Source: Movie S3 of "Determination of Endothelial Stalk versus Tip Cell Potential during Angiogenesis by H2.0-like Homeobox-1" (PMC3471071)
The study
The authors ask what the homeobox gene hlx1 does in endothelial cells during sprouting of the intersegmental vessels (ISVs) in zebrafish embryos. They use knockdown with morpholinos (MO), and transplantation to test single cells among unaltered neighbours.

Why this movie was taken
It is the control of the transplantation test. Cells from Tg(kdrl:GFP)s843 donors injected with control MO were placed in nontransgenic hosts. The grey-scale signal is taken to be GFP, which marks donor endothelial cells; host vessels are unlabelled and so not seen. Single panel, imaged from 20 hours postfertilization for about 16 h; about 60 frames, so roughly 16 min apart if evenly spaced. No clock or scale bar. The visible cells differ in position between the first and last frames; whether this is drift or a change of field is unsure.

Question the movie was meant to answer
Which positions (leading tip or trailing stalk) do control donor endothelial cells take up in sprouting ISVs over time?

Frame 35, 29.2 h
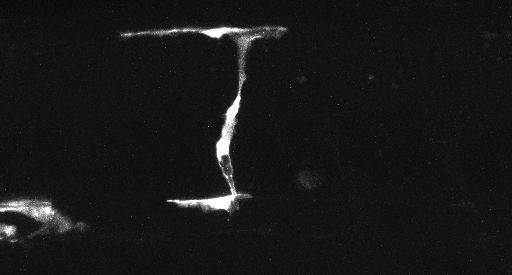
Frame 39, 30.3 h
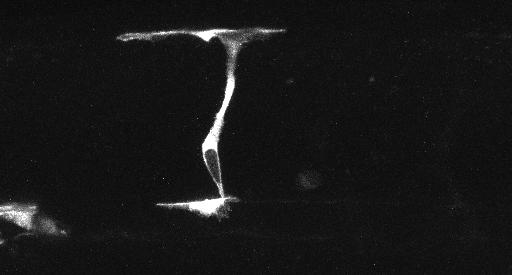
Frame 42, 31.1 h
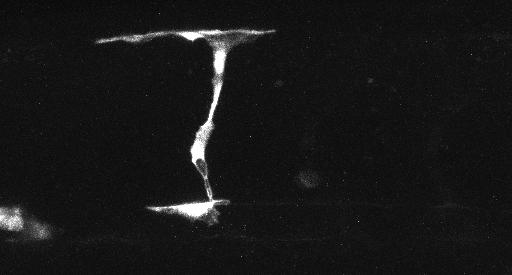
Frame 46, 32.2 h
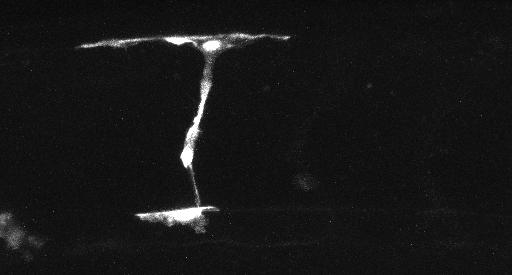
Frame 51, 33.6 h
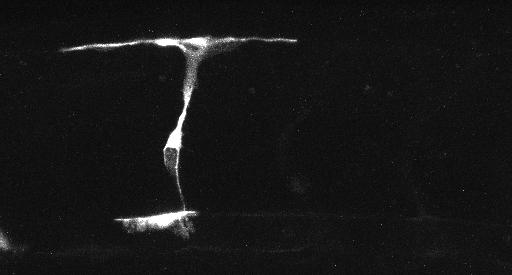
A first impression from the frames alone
Large GFP-poor compartment opens and collapses within about a frame, later without a visible opening to the aorta. Seen: a smooth-walled pocket with thin bright margins and a blunt dorsal end is largest at 30.0-30.3 h, shrinks by 30.8 h, closes to a thread by 32.2 h, reopens at a new level by 33.6 h and is gone by 34.1 h. Smaller pockets come and go from 24.6 h. Established: ISV lumens have been explained by intracellular vacuoles, by cord hollowing and by blood pressure inflating the membrane from the aorta. Inference: late pockets above a single thread fit poorly with direct inflation from the aorta. A reversible sealed vacuole or lumen is possible, but so is a sheet around an unlabelled host cell.

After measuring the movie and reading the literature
A growing vessel's hollow repeatedly opens and closes
In one labelled cell of one sprouting zebrafish vessel, a dark hollow opens and closes several times over hours; it is probably an unstable young vessel channel, but whether it is connected to the main artery cannot be told from this movie.

What cannot be settled comes first: dye, junction, host-cell and heartbeat tests cannot be run on this movie, and my measurements do not decide whether the pocket is open to the aorta. The evidence is one assessable donor stalk cell in one vessel of one embryo.

A new intersegmental vessel must be hollowed before it carries blood. In this control transplant only donor endothelial cells glow. Below the bright body of the lower donor cell, a smooth dark pocket with thin bright walls opens and closes repeatedly.

That is real. The pocket grows from 37 px at frame 37 to 249 and 324 px at frames 38-39 (30.0-30.3 h), falls to 81 at frame 40 and 0 at frame 46, returns to 112 at frame 47 and 153 at frame 51, and is gone from frame 53. There are four one-frame enlargements. Through frames 36-40 sharpness and GFP are nearly steady and no frames repeat. Later, frames 50-52 are slightly less sharp, so faintness there needs care.

The reader's inference is that late pockets above a thread fit poorly with filling from the aorta. By eye the late ventral rim fades beside the thread, which suggested open cups. Measurement is weaker: rim-over-floor contrast is 15-31 in five late pockets against 11-64 in frames 32-43, so the ranges overlap, and the basin test misses visible pockets too. Neither sealed nor open is shown. But host endothelium is invisible, so the lack of a visible opening is no strong argument against aortic filling.

The best explanation, about 60%, is the known instability of a young lumen. Stalk-cell lumens of this vessel extend from the aorta under plasma pressure, collapse easily on a local pressure drop and re-inflate (PMC4610218). Against an entirely ordinary course, wild-type lumens are reported as continuous within 30 min of initiation (PMC8380458), whereas here pockets come and go for about 7 h. The main rival, about 20%, is an isolated vacuole or pocket; rasip1 mutants have tracer-negative intracellular ones. A donor-host cord-hollowing pocket or a sheet round a host cell is less likely.

The source paper scores tip and stalk position and does not mention the pocket. No other movie could be opened. Against PMC4610218, which shows collapse around mitosis, only the multi-hour series in one mosaic cell is left as new. Dye injection with host and junction labels would decide the mechanism.

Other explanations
1. Large intracellular vacuole or isolated luminal pocket, not connected to the aorta: about 20%. For: outlined in projection, pinches, two stacked pockets at f25-27 and f37, long duration without stable lumen, rim above floor even late. Against: such isolated intracellular pockets are described in rasip1 mutants, mostly dorsal; late ventral rim weak.
2. Local cord-hollowing pocket between donor and host cell: about 10%. Same images; a junction label is needed.
3. Donor sheet or fork round an unlabelled host cell: about 6%. For: host cells are invisible and the late thread-plus-cup shape fits. Against: several-fold changes in one frame, smooth convex walls, and return.
4. Exclusion of lumen during mitosis (known, PMC4610218): about 3% as general cause. No rounding or division of the lower cell recognised by eye, but there is no nuclear marker.
5. Focus, drift or clipping artefact: about 1% for the main f36-40 event; it may contribute to the faint rim at f50-52.

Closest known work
Nearest: PMC4610218 (Aydogan 2015; opened, passages). Same: ISV stalk cells, lumen seen as an empty zone in cytoplasmic label, easily collapses on pressure drop and re-inflates. Differs: shown around mitosis (n=10 unicellular stalk cells). Left as new: only a multi-hour series of enlargements and closures without recognised division, in one mosaic donor cell.
PMC8380458 (Rasip1 2021; opened, passages): pockets dark in kdrl:EGFP, tracer-negative, intracellular by junction label; wild-type lumen continuous within 30 min. Differs: mutant, mostly dorsal/DLAV, merging rather than shown cycling. Nearest precedent for the isolated-pocket rival.
PMC11564304 (Yin 2024; opened, passages): immature rings form and collapse before stable luminal pockets; DLAV anastomosis, not stalk.
PMC7603353 (Marcksl1 2020; opened, passages) and review PMC7387577 (opened, passages): pressure-driven inverse blebs that expand and retract.
Gebala 2016 (PMC6485462) could not be opened; Herwig 2011 and Lenard 2013 not read.

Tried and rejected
My first reading, that the late pockets are shown to be open cups, is withdrawn: the spill test overlaps between early and late pockets, and the basin test misses visible pockets at f40-41. The basin also underestimates f39, so paired-wall area is used for size; that in turn reads 0 at f49 where a dim cup is visible. The first wall-pair pass picked up stray peaks. Floor values are biased low because the darkest pixel is taken, so spill contrasts of 11-31 may be partly noise. Searches 9-11, 16, 17, 22, 23, 29 and 32 (titles and abstracts only) found no report of repeated cycling in a single normal stalk cell.

